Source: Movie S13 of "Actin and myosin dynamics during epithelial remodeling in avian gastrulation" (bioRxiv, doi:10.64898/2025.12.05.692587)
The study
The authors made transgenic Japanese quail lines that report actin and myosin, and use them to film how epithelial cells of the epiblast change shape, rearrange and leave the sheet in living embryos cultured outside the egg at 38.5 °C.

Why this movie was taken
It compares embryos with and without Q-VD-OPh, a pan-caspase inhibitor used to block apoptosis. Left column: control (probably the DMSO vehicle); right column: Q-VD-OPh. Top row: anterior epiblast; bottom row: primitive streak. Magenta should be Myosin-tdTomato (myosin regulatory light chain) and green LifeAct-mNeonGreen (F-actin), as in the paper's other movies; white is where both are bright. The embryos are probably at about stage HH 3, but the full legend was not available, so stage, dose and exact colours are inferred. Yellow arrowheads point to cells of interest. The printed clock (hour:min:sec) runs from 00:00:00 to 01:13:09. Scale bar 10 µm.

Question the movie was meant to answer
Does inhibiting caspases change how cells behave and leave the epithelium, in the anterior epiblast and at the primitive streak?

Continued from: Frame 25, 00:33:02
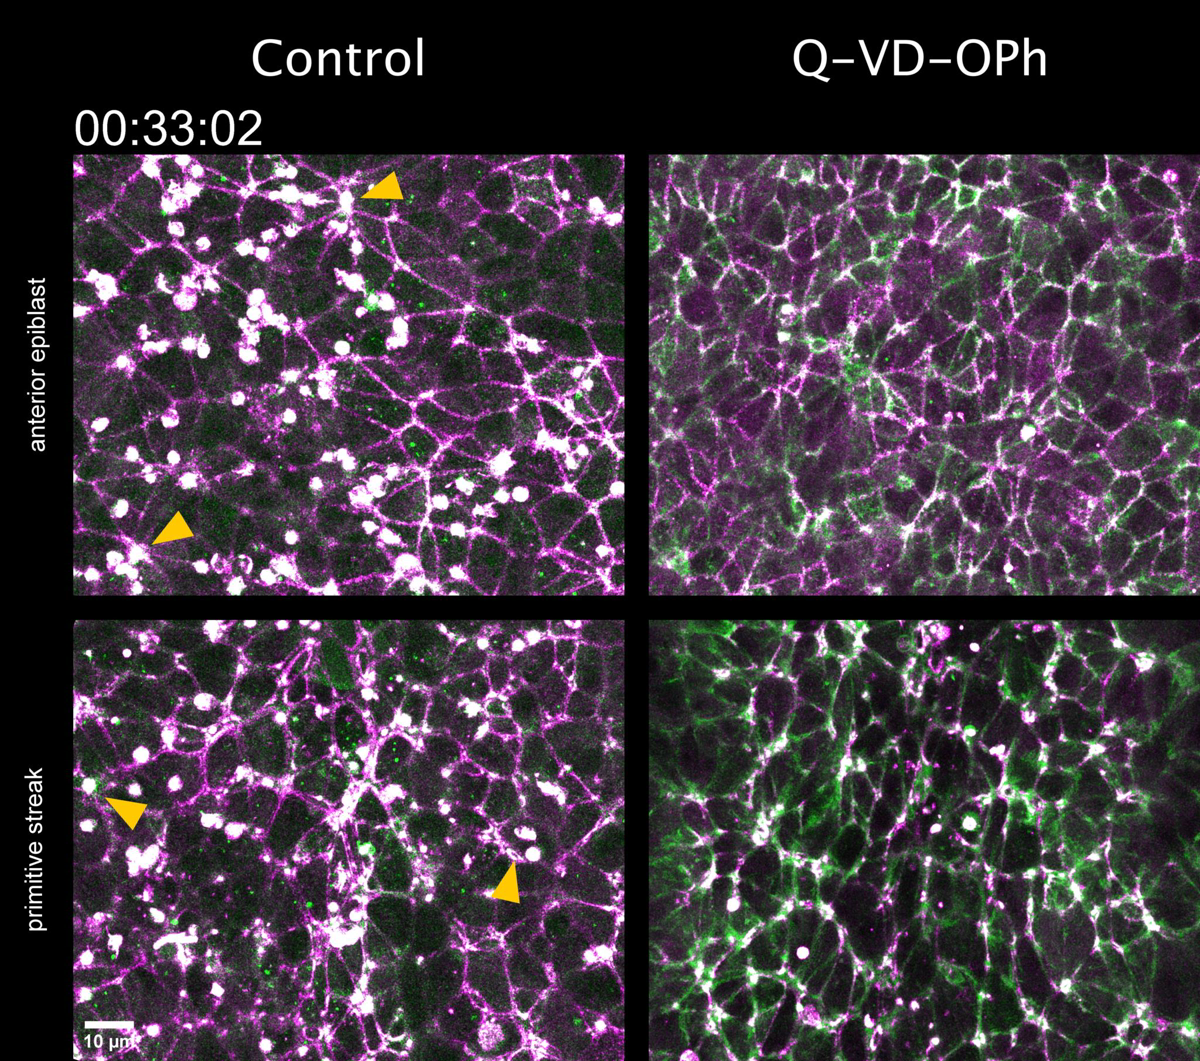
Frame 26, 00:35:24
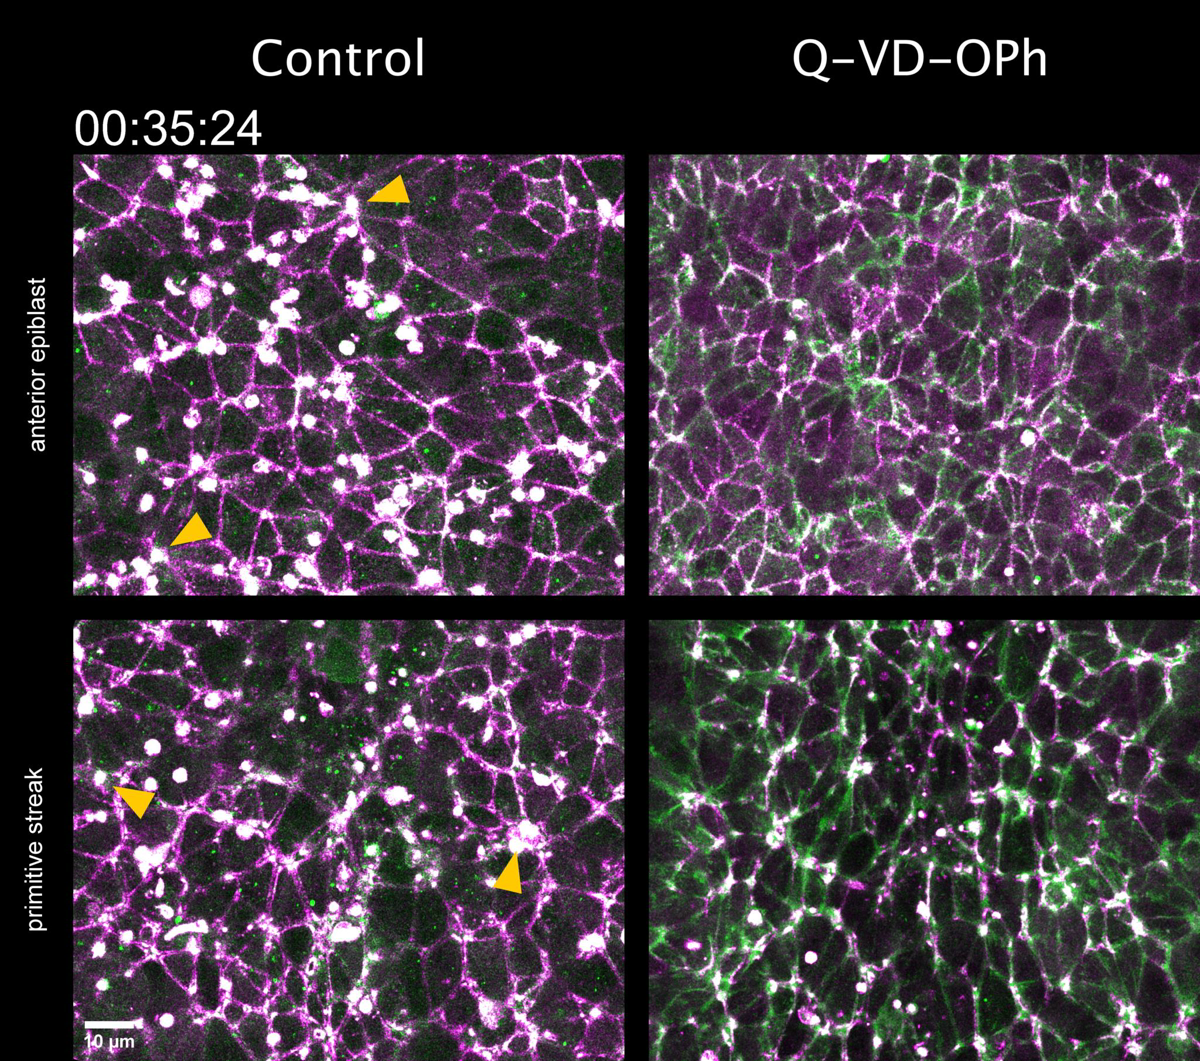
Neighbouring cells in the control anterior epiblast keep the sheet closed around the departing cells. Between the lower arrowed cell and the middle of the field, where borders were faint, a continuous actomyosin network is visible again, with junctions meeting at or between the compact bodies. Its return across so many cells supports my suspicion that the earlier fading was mostly focus. The upper arrowed cell keeps its dense focus and converging junctions, and the lower one remains a single compact focus beside older bodies, so closure is quick but the remains linger.

Beside the control streak, the arrowed cell nearer the midline has gone from a pair of bodies to a larger, jagged actomyosin focus with junctions running into it, probably neighbours drawing in. The dense midline band I read as collective constriction has broken up within about two minutes, and upper midline borders blurred too, so it was transient or partly a focus effect.

Under Q-VD-OPh, the anterior sheet stays cohesive with only isolated bodies, and streak cells retain actomyosin-rich junction rows and midline puncta. Ingression remains unproven.

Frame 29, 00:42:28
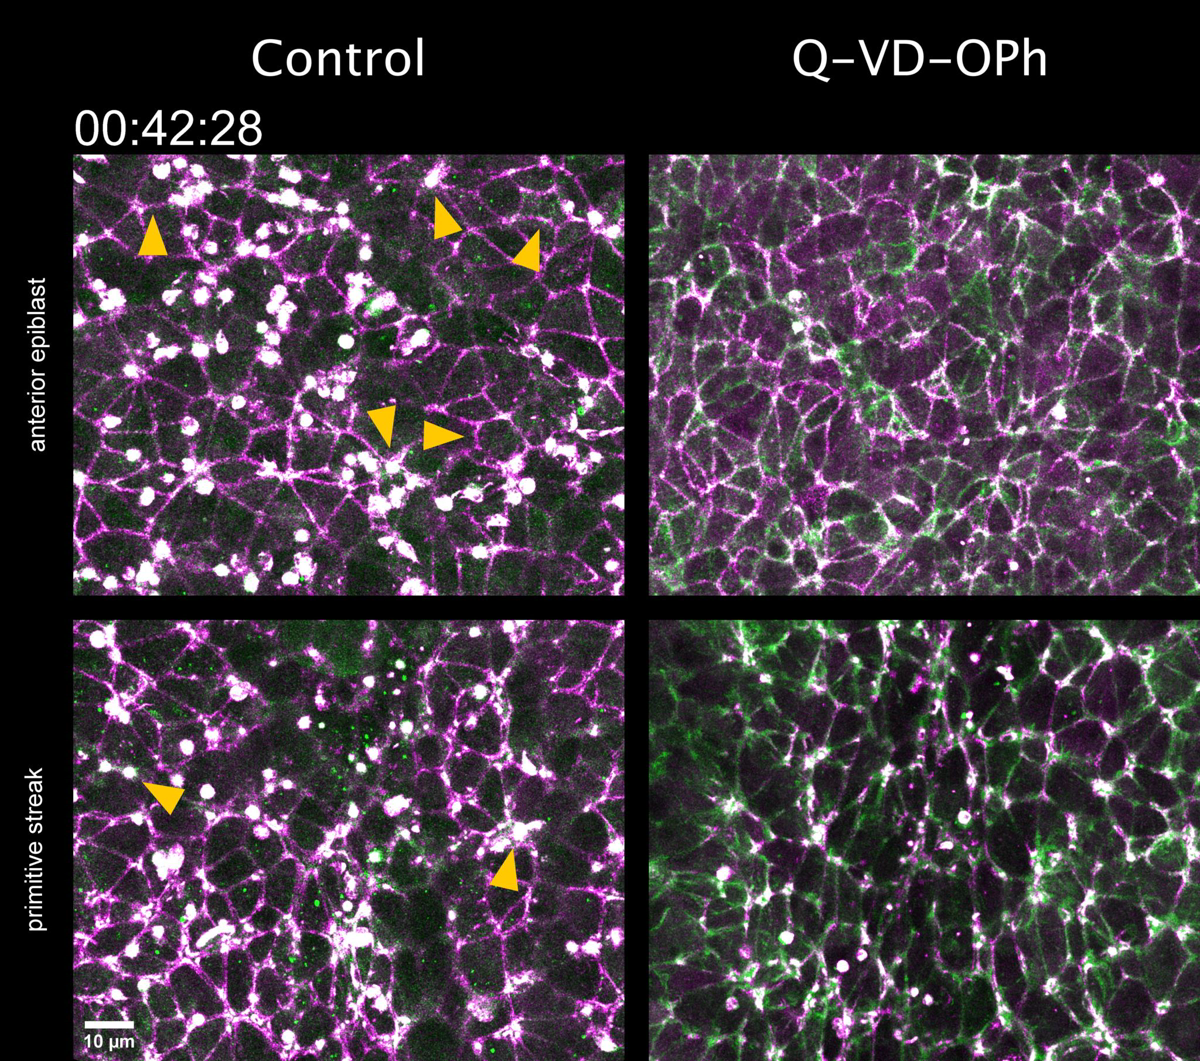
Control anterior cells keep starting new apical closures while earlier departures leave only debris. At the upper arrowed site, faint borders gave way within about two minutes to a compact actomyosin focus with junctions running into it, and the focus has persisted for a further two. Next to a cluster of older bodies, another marked cell gathered LifeAct-rich haze and then a star-like focus over about five minutes, again suggesting contraction across the apex as well as its rim. The three newest marked cells still have open apices.

Beside the control streak, the focus nearer the midline has spread into a jagged cluster. Across the midline, the other site brightened briefly, then resolved into a row of small bodies as nearby borders dimmed, partly through focus. A dense midline band has re-formed, so streak contraction may come in bouts.

Under Q-VD-OPh, the anterior sheet forms a small, persistent LifeAct-rich ring and a thickened junction chain but no fragmenting collapse. Actomyosin can therefore still concentrate locally with caspases inhibited. Streak ingression remains unproven.

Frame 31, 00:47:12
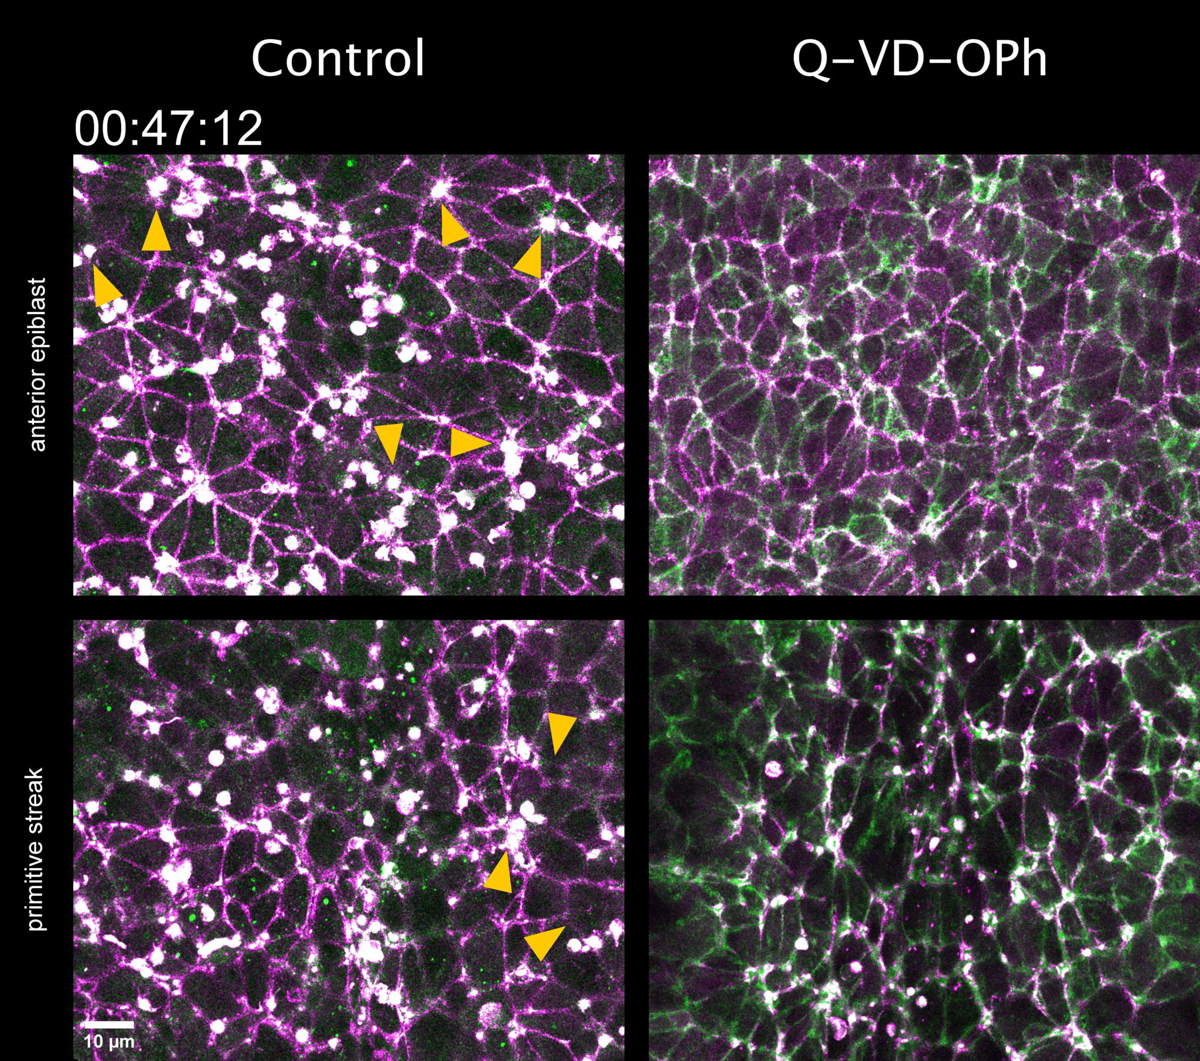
Control anterior cells complete apical closure within minutes, several almost in step. All three marked cells that still had open apices formed dense actomyosin foci in just over two minutes, and these persist for another two. One has become a compact, elongated body rich in both reporters, while another keeps a LifeAct-rich edge. The cell that had gathered LifeAct-rich haze is now a single round body among older ones, with its surroundings dimmed, so it has condensed rather than visibly broken up. The upper arrowed focus, now about seven minutes old, still anchors straight junctions. Several departures at once probably load their shared neighbours, although sharper focus also strengthens these borders.

Beside the control streak, the jagged cluster has condensed again with rounded lobes, while the row of small bodies across the midline lingers. Two newly marked sites show no clear collapse.

Under Q-VD-OPh, the anterior LifeAct-rich ring persists without closing or fragmenting, so local actomyosin enrichment alone does not lead to collapse here. At the streak, flanking cells keep moving in from both sides: since the start, transverse spacing has shrunk to roughly a third, against about half in the control, without matching stretch along the streak. Cells are not visibly crowding to match, so some are probably leaving the surface at the midline, by ingression or at least out of the focal plane.

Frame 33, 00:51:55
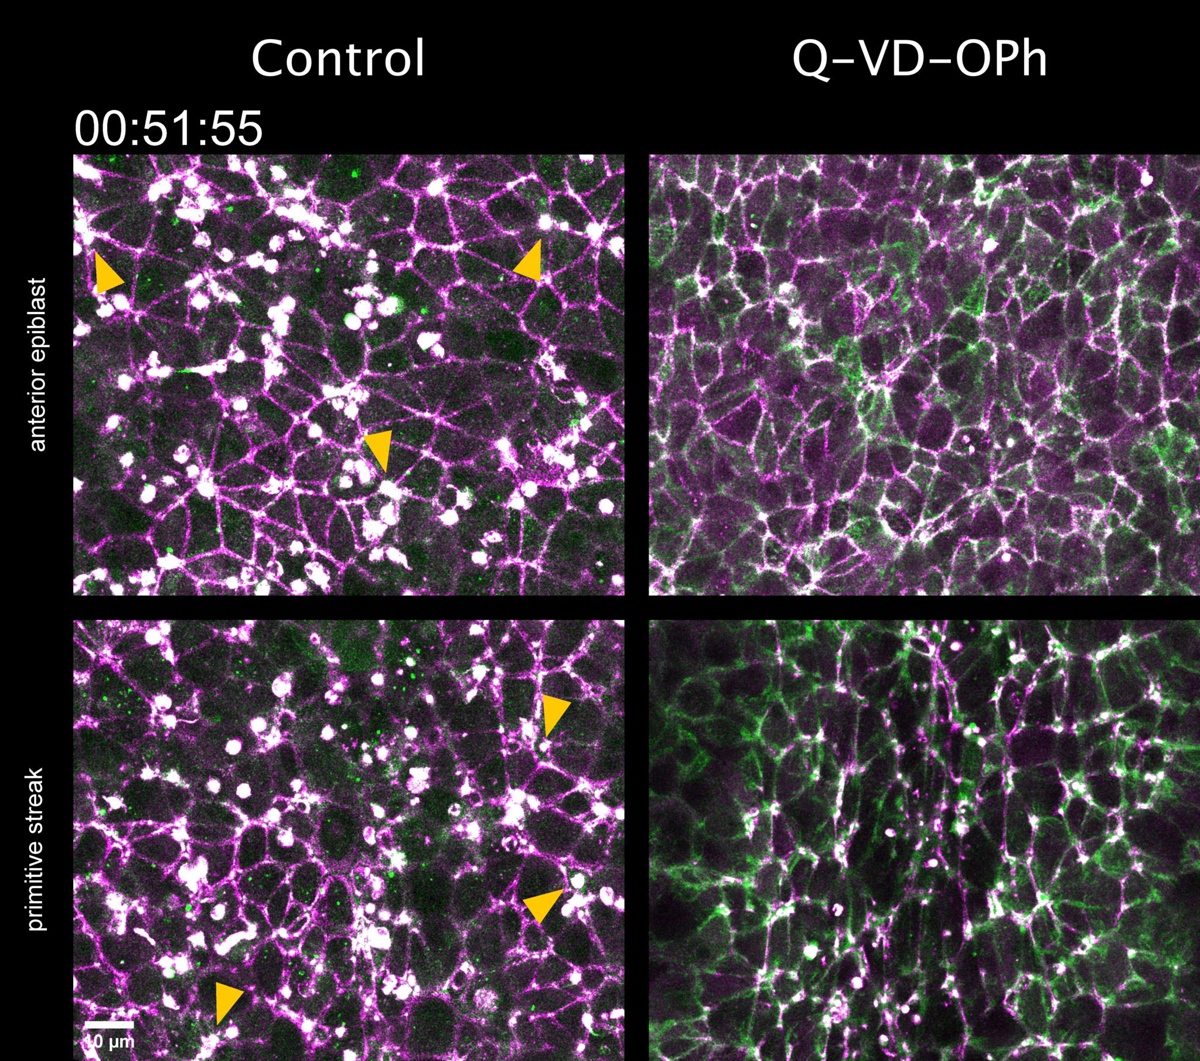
Control cells beside the streak are now collapsing much as anterior cells do. At one marked site that looked unremarkable, actomyosin drew into a dense focus with junctions running into it within about two minutes, then rounded up within two more into a compact body with a LifeAct-rich rim, next to bodies that were already there. A newly marked cell on the other side of the midline is gathering a jagged focus.

In the control anterior epiblast, the cell at the edge of the field has gone from a small body to a bright focus anchoring several junctions. Another has shrunk to one compact body while its neighbours' borders stay continuous, so they probably resealed the sheet.

Under Q-VD-OPh, anterior junctions have converged on a LifeAct-rich star, the nearest thing yet to a control rosette. Convergence may therefore not need caspases, whereas collapse into a dense, lasting actomyosin body, still unseen here, probably does. Streak midline cells show more closely spaced, beaded junction rows, consistent with apical narrowing, though focus may contribute and single-cell ingression remains unresolved.

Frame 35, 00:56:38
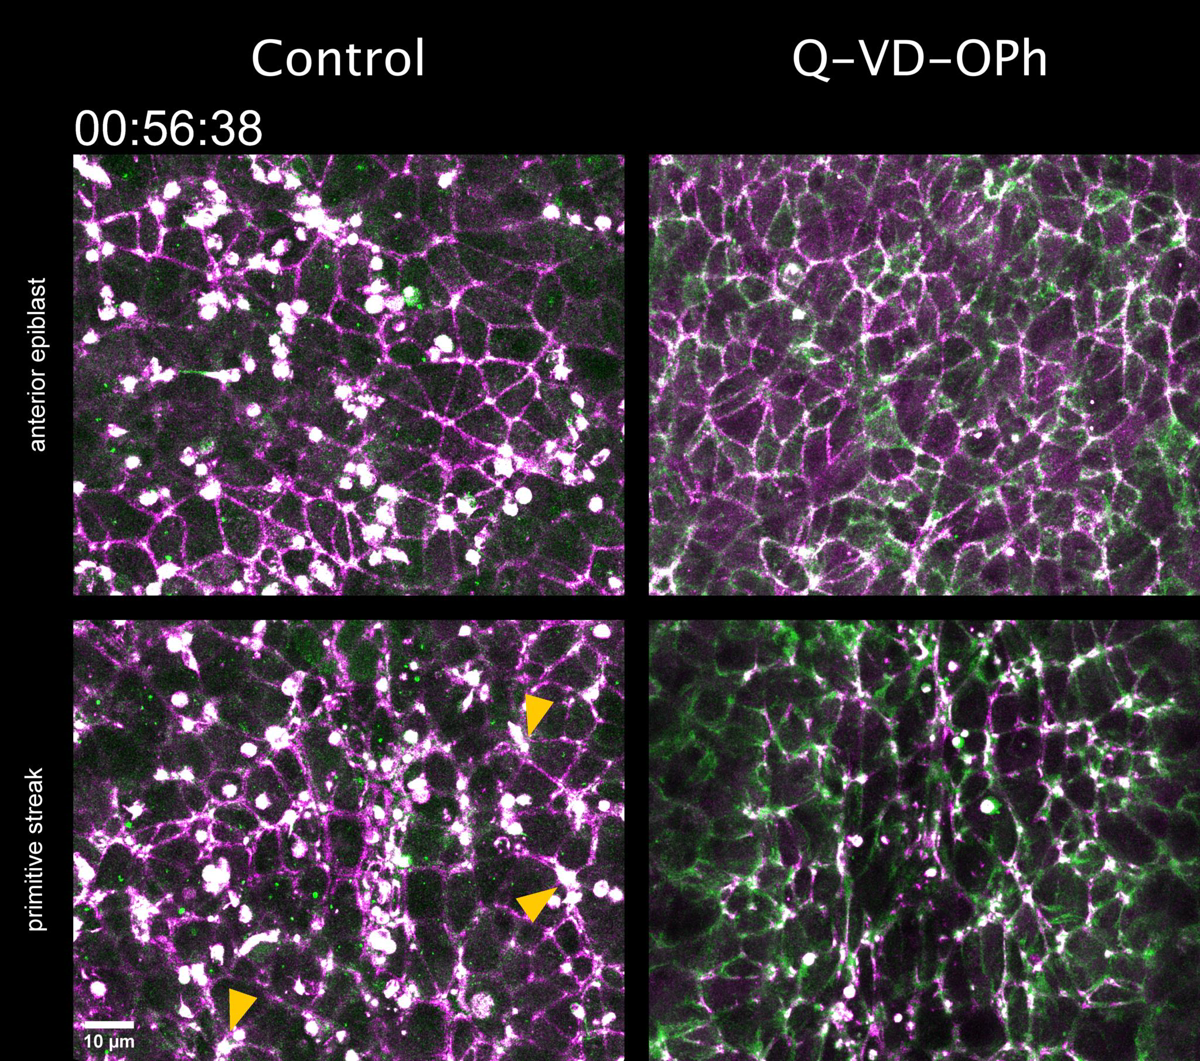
Control cells beside the streak keep contracting, with neighbours drawn in around them. At one marked site, irregular actomyosin clumps have drawn into a denser, jagged focus that anchors several junctions. Across the midline, the gathering focus briefly formed a LifeAct-rimmed cluster and then settled into a compact body beside an older one. Nearest the lateral edge of the field, the rounded body has spread back into a single angular focus joined by junctions, probably the same remains as neighbours pull in around them. Along the midline, a dense column of beaded junctions and small bodies has emerged within about two minutes, consistent with another contractile bout, though improved focus probably contributes.

In the control anterior epiblast, several tight rosettes have given way to more evenly polygonal apices around lingering debris, as if tension eased after closure. Focus loss hides other areas.

Under Q-VD-OPh, the anterior LifeAct-rich star has dispersed, and an existing vertex nearby brightened into a second star and faded within minutes, neither leaving a cluster of bodies. Such convergence may be reversible or end in intact departure; I cannot tell which. Streak junction rows persist, but single-cell ingression remains unresolved.

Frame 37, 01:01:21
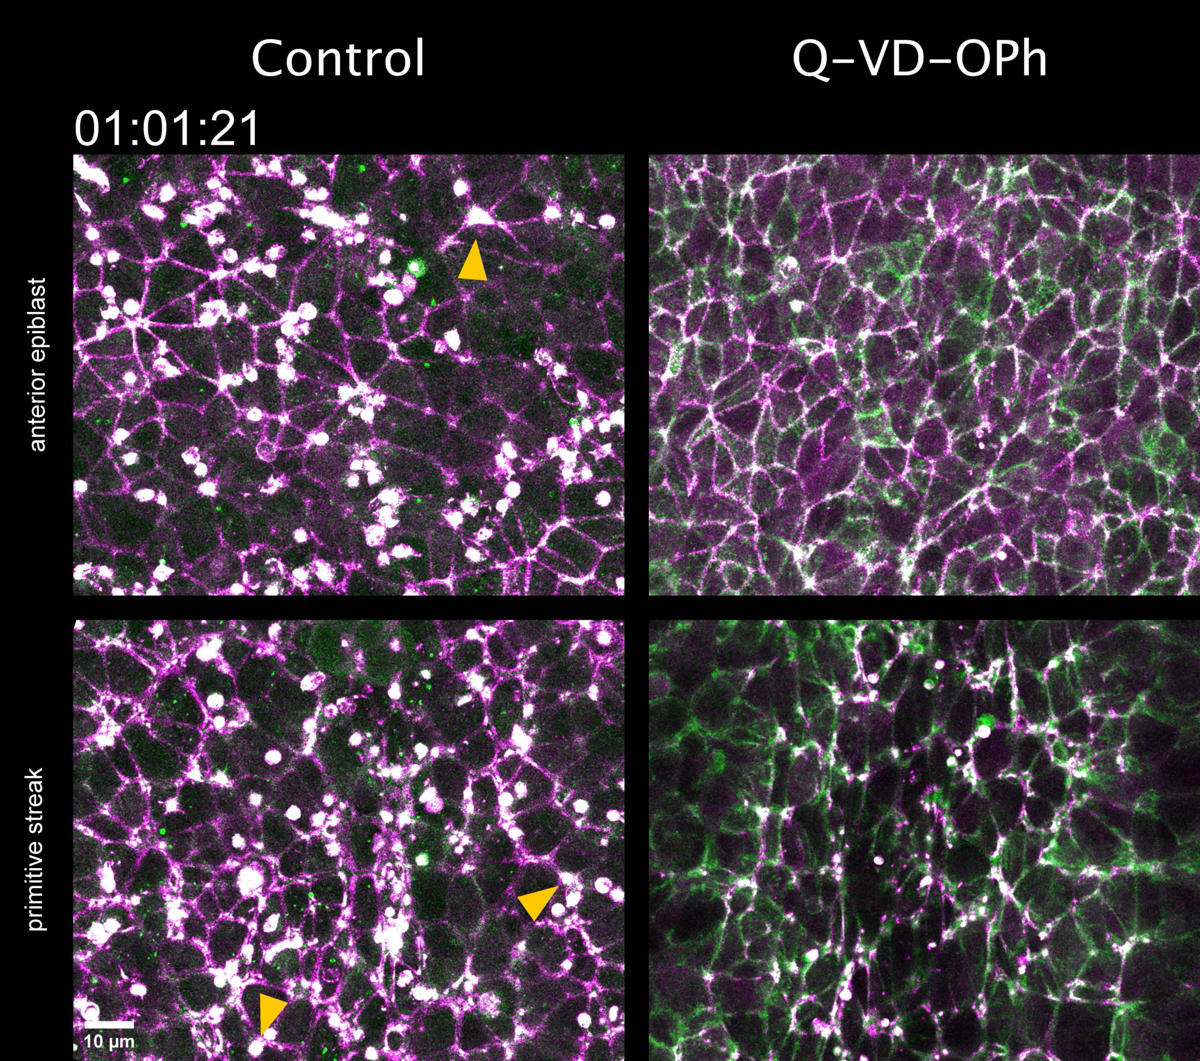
Control anterior cells still go from a relaxed apex to full collapse within minutes. The newly marked cell had only blurred, myosin-rich borders midway through the interval, and just over two minutes later it is a dense, angular actomyosin focus with junctions drawn into it. An unmarked site across the field, strewn with bodies earlier, now anchors a rosette of long, straight junctions, probably neighbours under tension, though sharper focus there helps reveal it.

Beside the control streak, the angular focus near the field's edge has shrunk to a compact body lying among older ones, so it was a collapsing cell rather than neighbours sealing an empty gap. The lower marked site is reduced to a round body beside an older one. Far from the midline, an unmarked cell has gathered a jagged focus. The midline column persists.

Under Q-VD-OPh, anterior junctions converge at a few vertices without a dense body forming, supporting convergence without caspases. Streak junction rows have become shorter and more beaded, with small bodies between them; single-cell ingression remains unresolved.

